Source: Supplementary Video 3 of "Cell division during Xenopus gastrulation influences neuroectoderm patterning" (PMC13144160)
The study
The authors examine cell division in Xenopus laevis gastrulae, using DNA synthesis inhibitors, in situ hybridization and live imaging of nuclei.

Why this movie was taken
It is one of three views of the same untreated transgenic embryo (CMV:hist2h2be-GFP; CMV:mRFP), here focused on the left-ventral non-involuting marginal zone, from stage 10.5 to stage 15. White spots are nuclei (histone H2B-GFP, 488 nm excitation). Single panel; animal pole up, vegetal pole down. Light-sheet microscope, 20x, planes 3 µm apart; different heights of the ectoderm are captured but deep layers are not. One image every 3 min, 200 frames, 10 h. No scale bar or clock visible in the frames supplied.

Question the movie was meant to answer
How do nuclei in this region behave over time, including whether, when and in what orientation cells divide?

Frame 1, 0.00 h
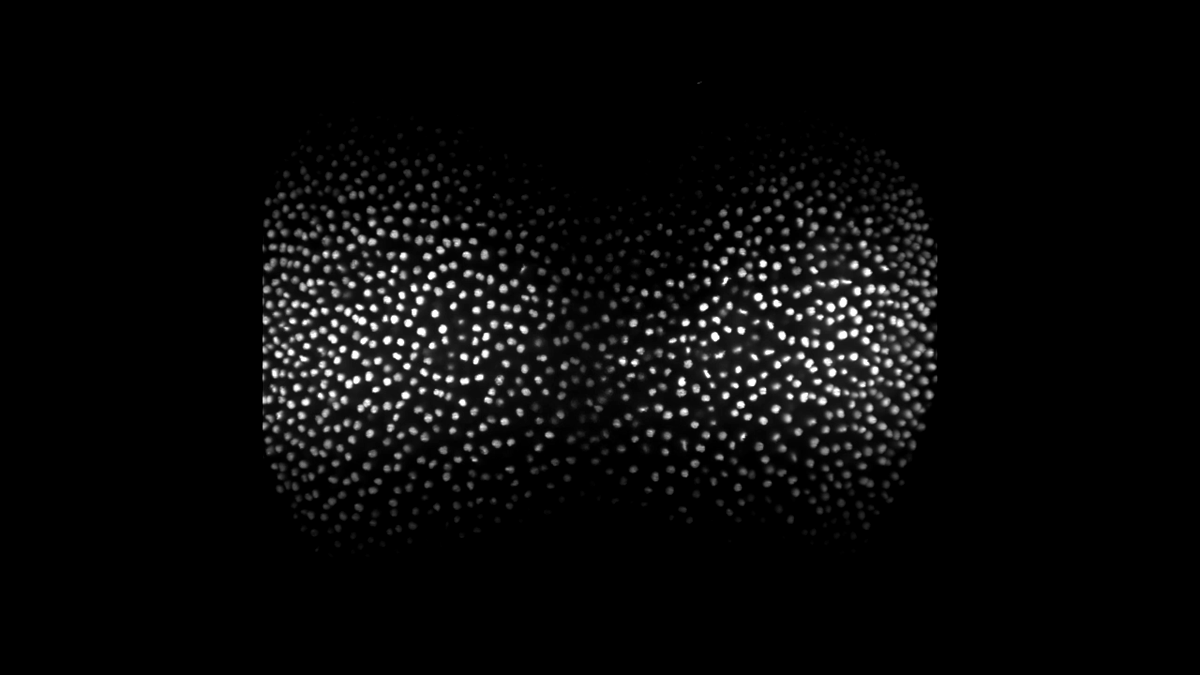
This is the ectoderm of a living Xenopus gastrula, probably the left-ventral side, including the non-involuting marginal zone: tissue that stays on the surface while neighbouring mesoderm rolls inside at the blastopore. From other work, an outer epithelium here covers deeper cells, and together they thin and spread vegetally by epiboly. Earlier cleavages are fast and nearly synchronous; after the midblastula transition, gap phases lengthen cycles and neighbours fall out of step. Histone H2B-GFP sits in chromatin, so it reports both where each cell is and whether its chromosomes are condensed. The movie asks when these cells divide and along which axis as the tissue is reshaped.

At about stage 10.5, the tissue is proliferating asynchronously. Most nuclei are rounded or slightly lobed, as in interphase, but the close-up also contains compact, intense bars, probably metaphase plates seen edge-on, scattered among interphase neighbours. Since a spindle lies perpendicular to its plate, the varied bar angles suggest no single division axis here, though one frame cannot establish this. Small, close-set nuclei may be recent daughters or cells at different depths. The dim band between the two brighter regions still holds nuclei, so it probably reflects illumination rather than cell loss.

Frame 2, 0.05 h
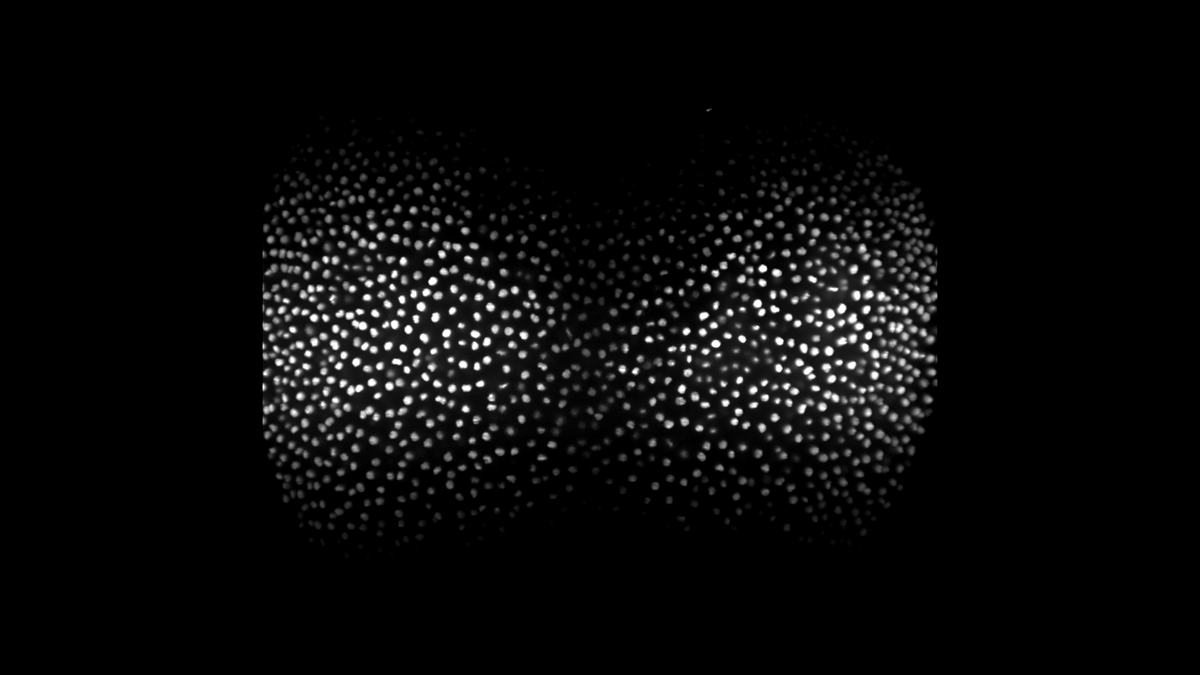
A patch of cells in the marginal zone appears to have passed from metaphase into anaphase or telophase within 3 min. Allowing for the tissue's displacement, several of the intense bars in the close-up are replaced by two smaller, dimmer H2B masses lying either side of the plate's former position. This supports reading the bars as plates, each splitting its chromatin between two daughters, though matching across one interval is tentative. Many pairs separate roughly along the animal–vegetal direction, but at least one lies across it, so orientation is not uniform. Another nucleus seems to have condensed from a lobed mass into a bar, and at least one bar persists.

I described the mitoses as simply scattered; many are in fact clustered, suggesting local partial synchrony, perhaps from recently shared ancestry.

Nuclei across the field also jump vegetally together, and the more vegetal ones move about half again as far as those nearer the animal pole. An abrupt shared jump fits the whole embryo shifting or rotating, but the gradient leaves room for epiboly.

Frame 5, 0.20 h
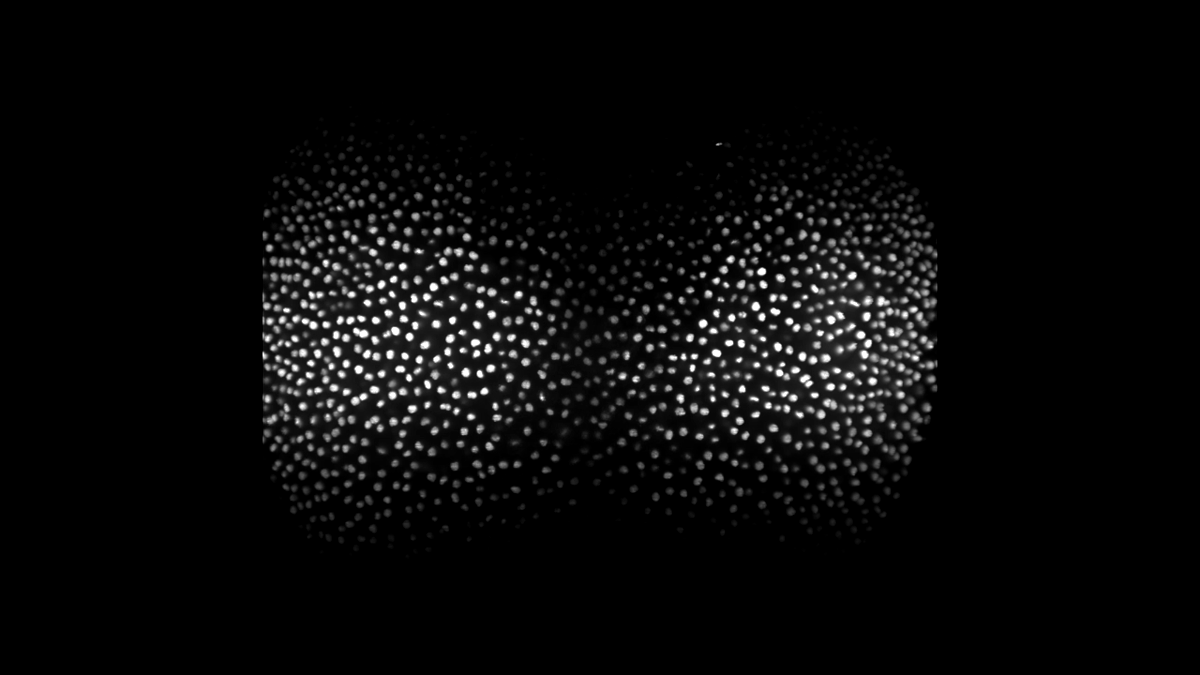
Another group of cells enters mitosis, this time toward the animal side of the close-up, while most neighbours stay in interphase. Within about 9 min, several rounded or elongated nuclei there give way to compact H2B bars, probably metaphase plates seen edge-on, and most of these appear only in the last 3–6 min. One plate persists across the last interval but tilts, so its spindle may still be rotating, and a single snapshot of a plate need not predict the final division axis. Most of the new bars lie roughly across the animal–vegetal axis, so their spindles would point along it, but several are oblique.

Their grouping supports local partial synchrony, although shared ancestry remains a guess. The cells that divided earlier probably now have daughters decondensing into interphase, but these are hard to pair with confidence.

After the first abrupt jump, vegetal movement becomes slower and graded: vegetal nuclei travel more than twice as far as animal ones, so the sheet lengthens along the animal–vegetal axis by about 2% in 9 min. Rigid rotation would not stretch the tissue this way, so epiboly has become the better explanation.

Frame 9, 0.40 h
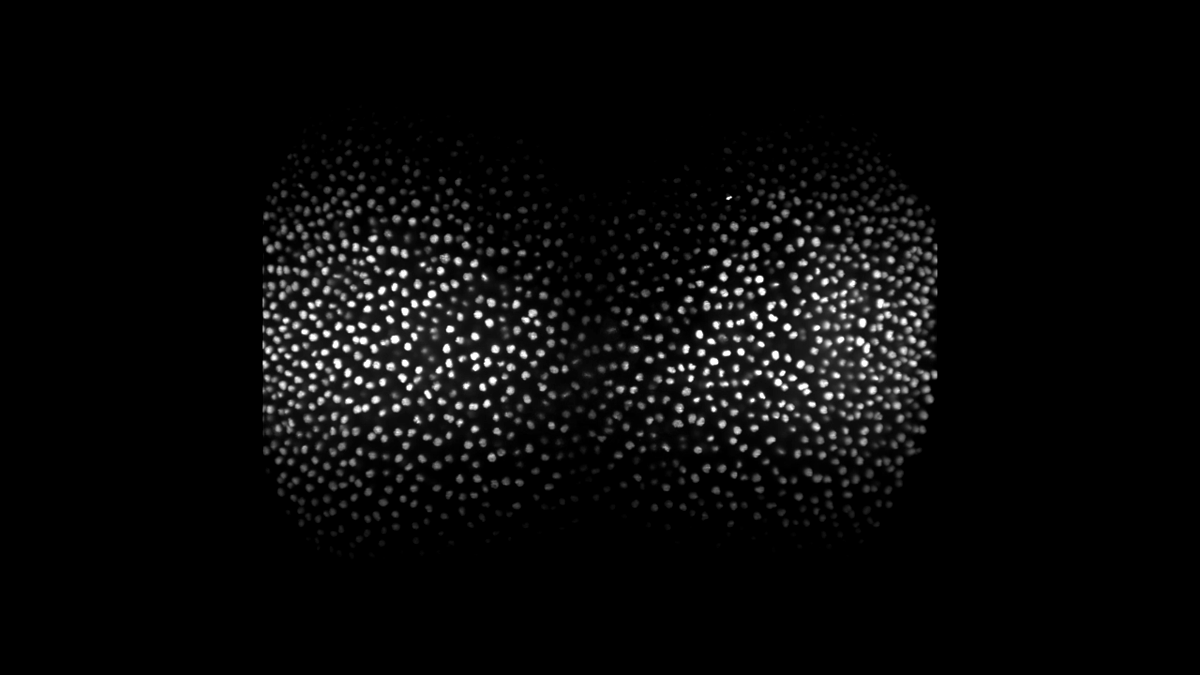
The animal-side group of cells is now completing mitosis, and cells next to it follow a few minutes later. Over 12 min, several plates seen earlier are replaced by small, dim H2B masses, probably daughter chromatin. Slightly vegetal to them, two further nuclei condense into bars by 0.30 h, remain as bars at 0.35 h, and by 0.40 h are gone, with small, dim masses near their former positions. Visible metaphase therefore lasts only a few minutes, with segregation completed within one 3 min interval. This staggered order looks like neighbours at slightly different cycle phases; a travelling trigger is possible but untested.

The daughters' dimness fits chromatin split in two, although focal depth may contribute. One pair probably separates along the animal–vegetal axis, while the other lies obliquely, so there is still no single axis.

Bars also appear briefly in the central band, confirming that its cells are proliferating. Vegetal movement continues and stays graded, with vegetal nuclei travelling well over half again as far as animal ones. The ectoderm lengthens by roughly a further 2% along that axis and narrows slightly across it, as expected of epiboly.

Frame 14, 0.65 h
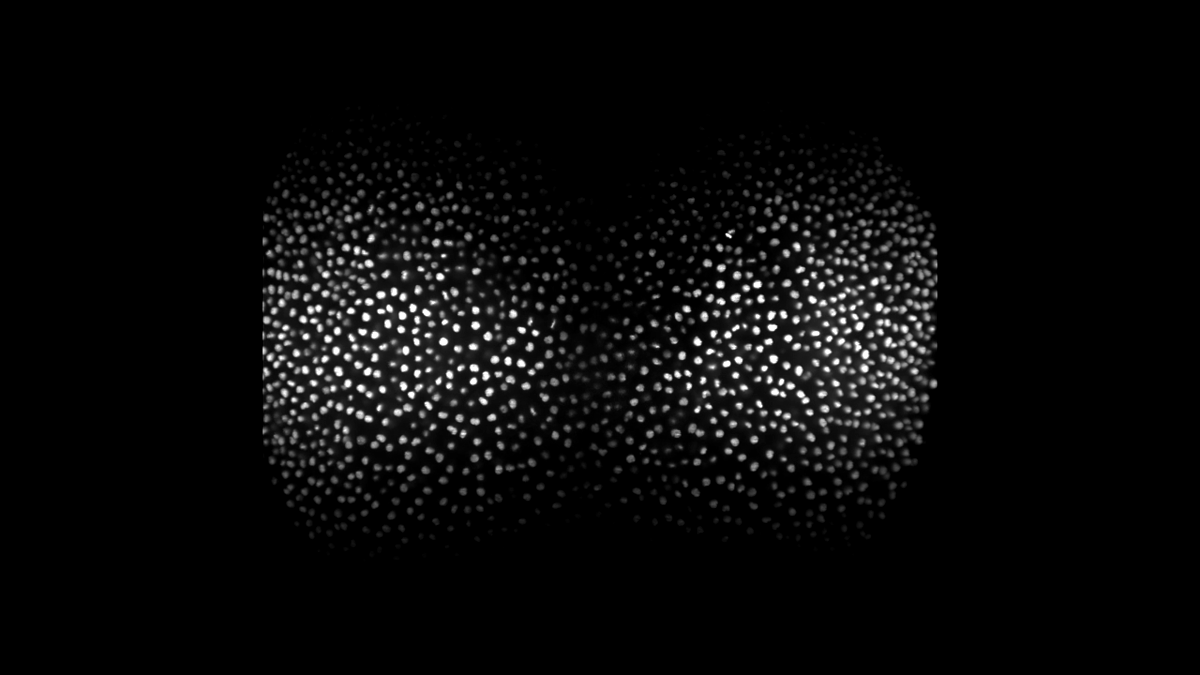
Mitosis continues in waves of small local groups while most cells stay in interphase; at least four dozen cells divide across the field in these 15 min. On the animal side of the close-up, a nucleus with clumped H2B texture at 0.40 h, probably prophase chromatin, appears to become a compact plate by 0.45 h. A loose row of bars then appears nearby around 0.55 h and persists in part to 0.60 h. Most lie across the animal–vegetal axis, which would point their spindles along it. By 0.65 h, however, other plates run nearly parallel to that axis, including one beside the central band, so the spindle directions remain mixed. The central band also shows a brief cluster of plates near 0.50 h.

Nuclei keep moving vegetally, vegetal ones about twice as far as animal ones, and the sheet lengthens by nearly 3% in 15 min. The same lengthening appears in the companion views of the embryo's other sides. Epiboly is therefore visibly stretching the ectoderm, whatever rotation or drift is added to it.

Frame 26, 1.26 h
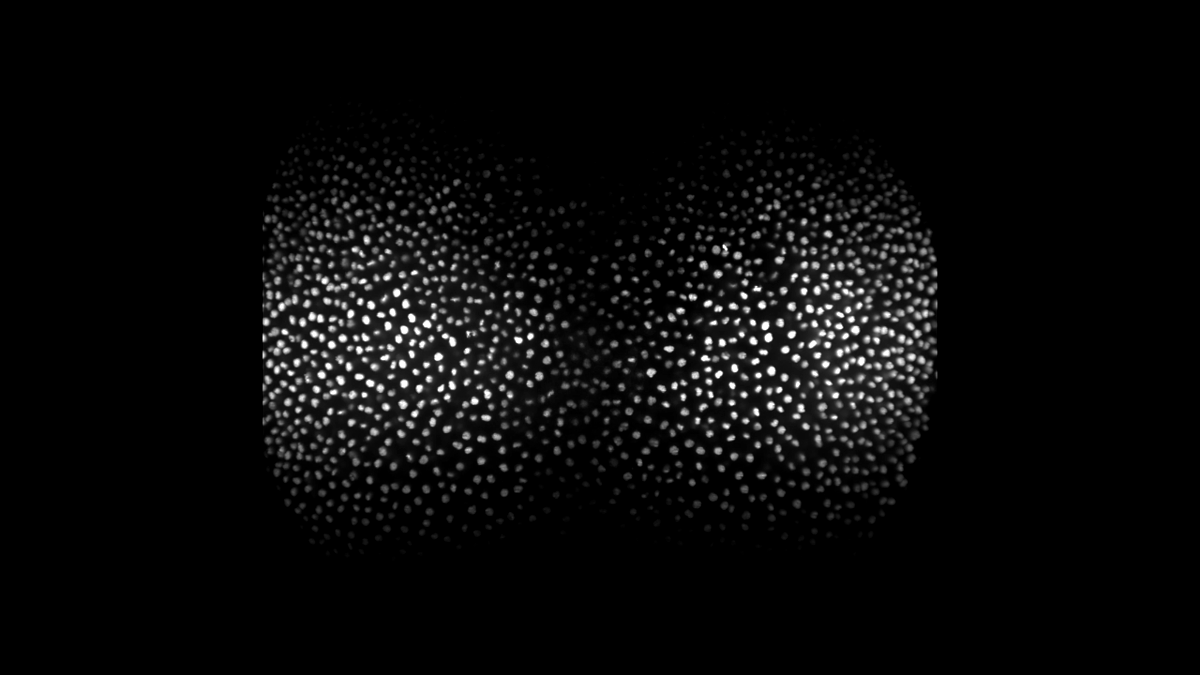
Division and epiboly now run together, so the ectoderm gains cells while it stretches. At least 90 of roughly 900 visible nuclei divide in these 36 min, about 15% per hour, and nuclei become smaller, most clearly on the flank opposite the close-up. Cell division without growth, known from other work on early *Xenopus* embryos, would explain this. In the close-up itself nuclear density hardly changes, because the sheet lengthens by about 6% along the animal–vegetal axis as its cells divide. Not every cell cycles together: one large nucleus near the centre stays undivided throughout, which fits lengthened interphases. Bars still lie at mixed angles.

Vegetal movement slows after about 0.75 h near the animal side but continues farther vegetally, more than twice as far. That gradient is epibolic spreading rather than simple settling.

One very intense, compact body lies over the sheet throughout. It came from beyond the animal edge of the visible tissue, travelling several times faster than any nucleus until about 0.5 h, and has only now slowed to the sheet's pace. It is therefore most probably loose fluorescent debris outside the epithelium, not a mitotic cell.

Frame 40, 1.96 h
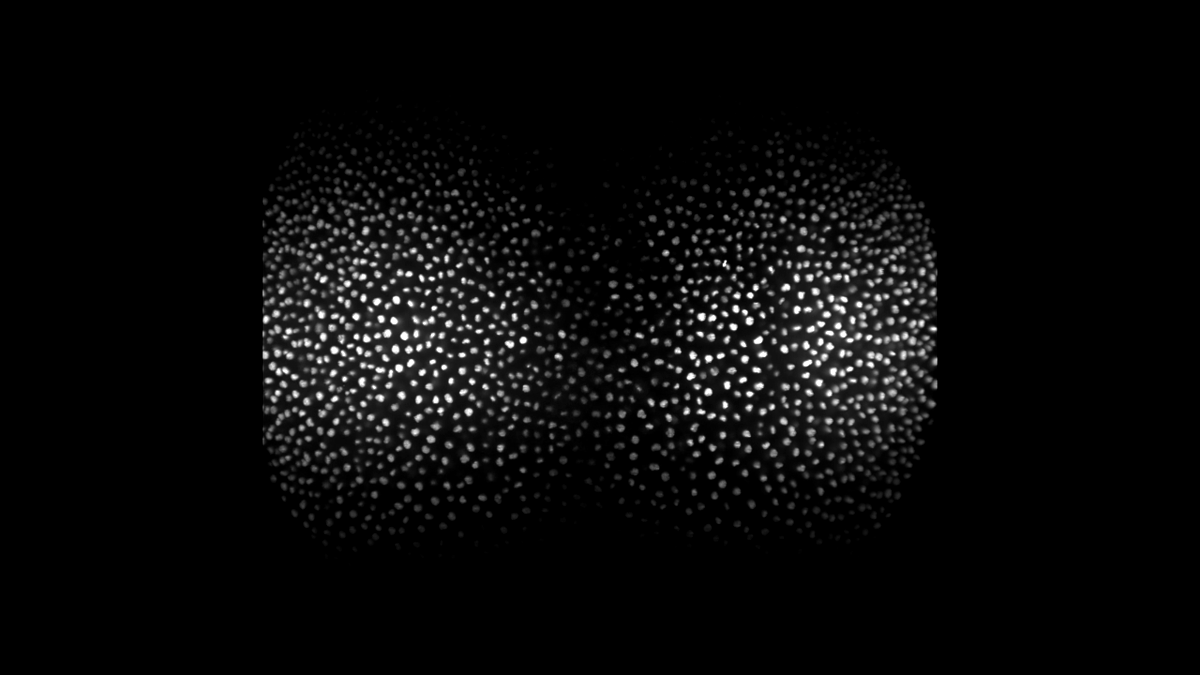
Division continues in small patches and near its briskest pace: roughly 120 cells divide across the field in 42 min, while most of this ectoderm at any moment is in interphase. Toward the animal side of the close-up, larger, spaced nuclei give way between about 1.36 and 1.71 h to a closer-set population with some short bars and small, flattened H2B masses, as local mitoses would leave. Nearer the centre, several large nuclei remain rounded and undivided through at least 1.71 h, consistent with long, unequal interphases.

Epiboly is at its clearest. Animal nuclei barely move while vegetal ones advance steadily, so the sheet lengthens by about 8% along the animal–vegetal axis and narrows by 2–3% across it. Tissue first measured at 0.00 h is now nearly 30% longer in that direction. Rigid rotation cannot do this, since it preserves distances along the surface.

The intense body persists without resolving into two daughter masses. It changes from irregular to a transverse bar at 1.51 h, then tilts and looks lobed by 1.96 h, and it advances about twice as far as the nuclei beneath it. That fits loose debris tumbling over the sheet.

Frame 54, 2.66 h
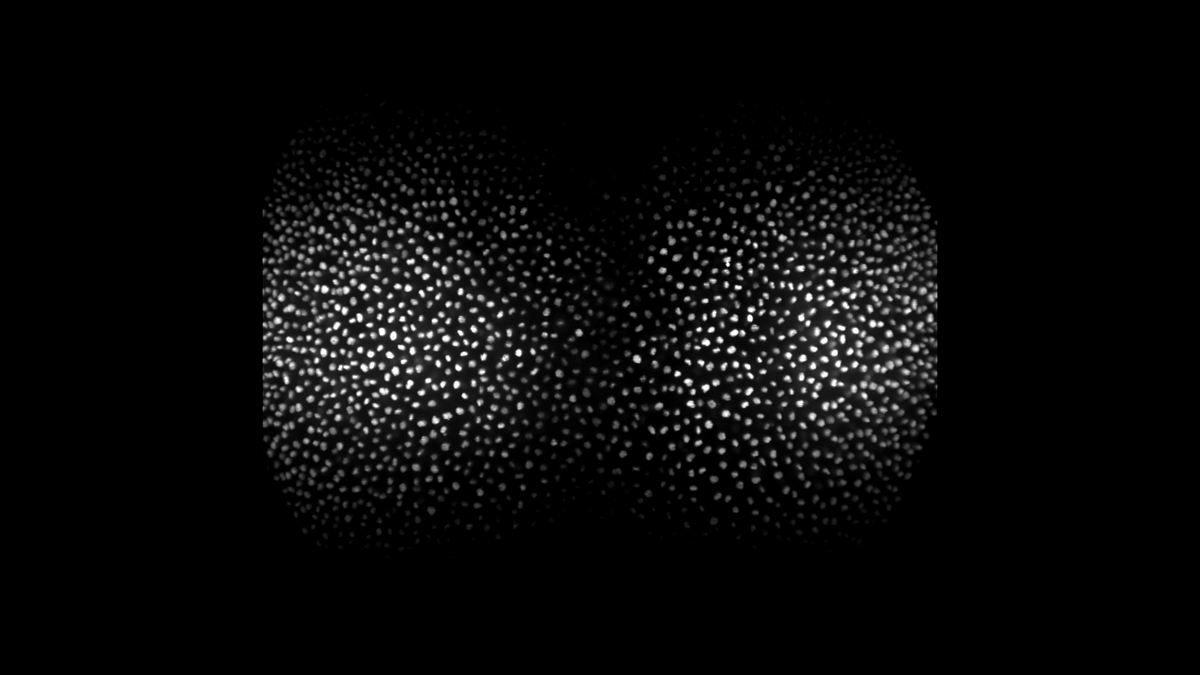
Cells in the slow-cycling patch that kept large nuclei through 1.71 h now appear to be dividing. Near the inner side of the close-up, several nuclei remain large and rounded until about 2.21–2.31 h, then give way over the next 20 min to smaller, closer-set H2B masses, some short and bar-like. Staggered mitoses after a long interphase probably explain this. Across the field about 100 cells divide in these 42 min, slightly fewer per nucleus than before, so cycles may be beginning to lengthen.

The ectoderm keeps local order while it shifts: a short transverse row of nuclei remains recognisable as it drifts vegetally, arguing against extensive cell mixing there. Vegetal nuclei again move half as far again as animal ones or more, lengthening the sheet by a further 5–6%, so epiboly continues.

The intense body stays put while the nuclei beneath it advance about three nuclear diameters. It now looks like separate lobes or fragments. Since it is not carried by the epithelium, it is debris lying outside it rather than a stalled metaphase.

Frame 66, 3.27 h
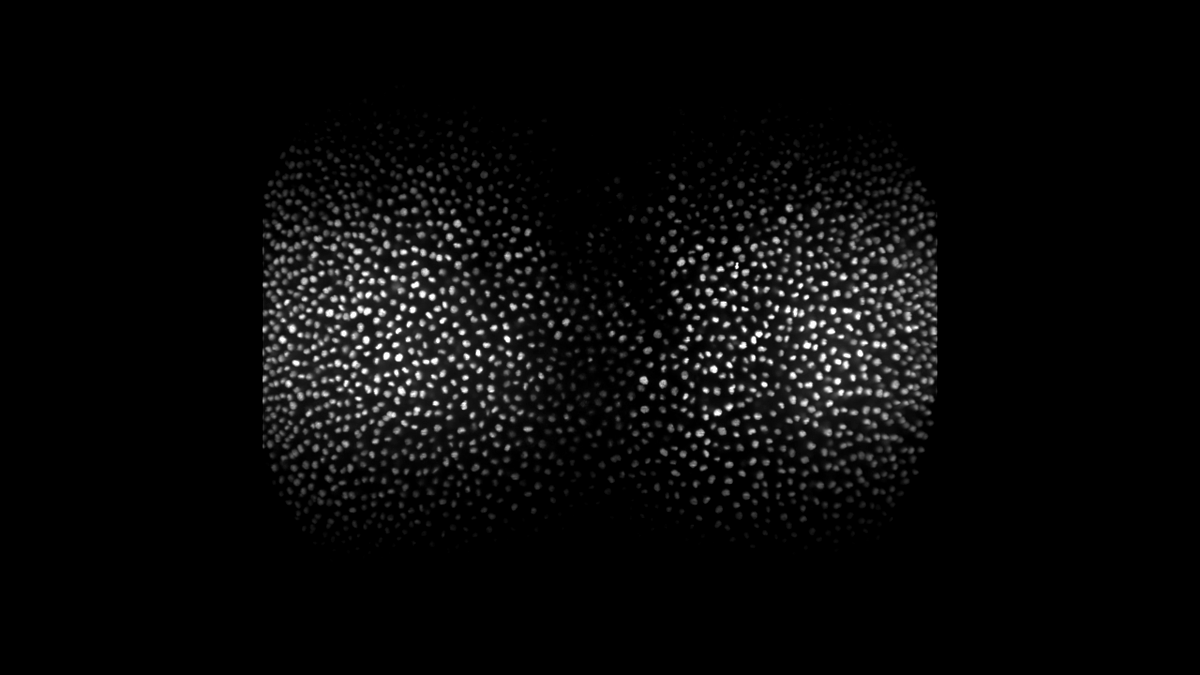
Cell division eases but does not stop while the ectoderm shifts faster vegetally. More than 60 of about 1,150 visible nuclei divide in these 37 min, about 9% per hour against roughly 14–18% per hour before 2.7 h. In the close-up single large nuclei still turn ragged, flatten into plates for 3–6 min and give two small masses, for example near 2.8 h and again near 3.0 h. Lengthening cycles, known from other work on gastrulae, would fit. One large nucleus beside the central band stays undivided throughout.

Stretching along the animal–vegetal axis falls to about 2%, so epiboly is tapering. The faster movement must have another cause: in the companion views the opposite ventral flank also starts to move vegetally while the dorsal side turns animalward, as if the whole embryo tilts about its left–right axis. Neighbours keep their relative positions, with little sign of mixing.

The intense body slides sideways and hardly moves vegetally while the sheet passes beneath it, as debris outside the epithelium would.

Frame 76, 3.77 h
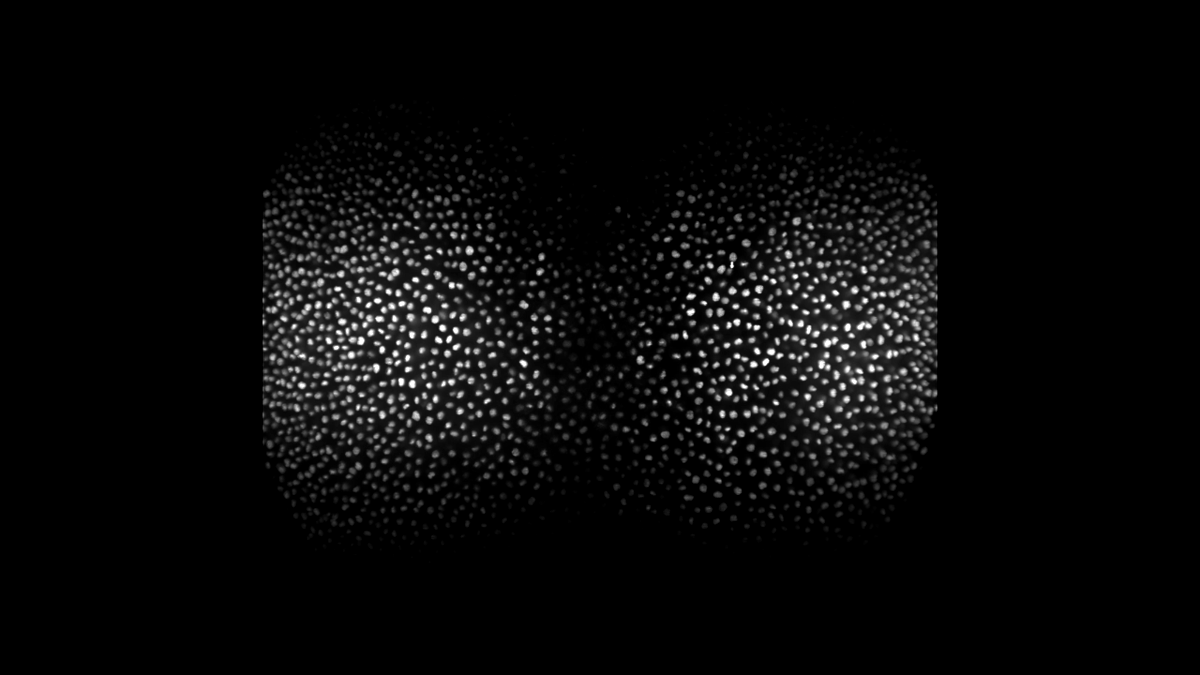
Cells keep dividing at a moderate rate while the ectoderm moves almost as a single sheet. At least 50 divide across the field in these 30 min, about 9% per hour; in the close-up, several nuclei near the central band turn ragged or flatten into plates around 3.4 h. Two adjacent rounded nuclei near the centre of the close-up keep their spacing and H2B intensity throughout, with neither dividing, so cycle lengths differ between neighbours.

That pair moves vegetally at a steady pace and also slightly away from the band. Nuclei on both sides of the band shift in the same direction and by similar amounts, and animal–vegetal stretching is only about 1%, so epiboly contributes little now. In the companion dorsal view tissue is meanwhile moving animalward, and on the opposite ventral flank vegetally. Tilting of the whole embryo about its left–right axis explains all three.

The intense body makes no net vegetal progress while nearby nuclei pass it, which fits debris lying outside the sheet.

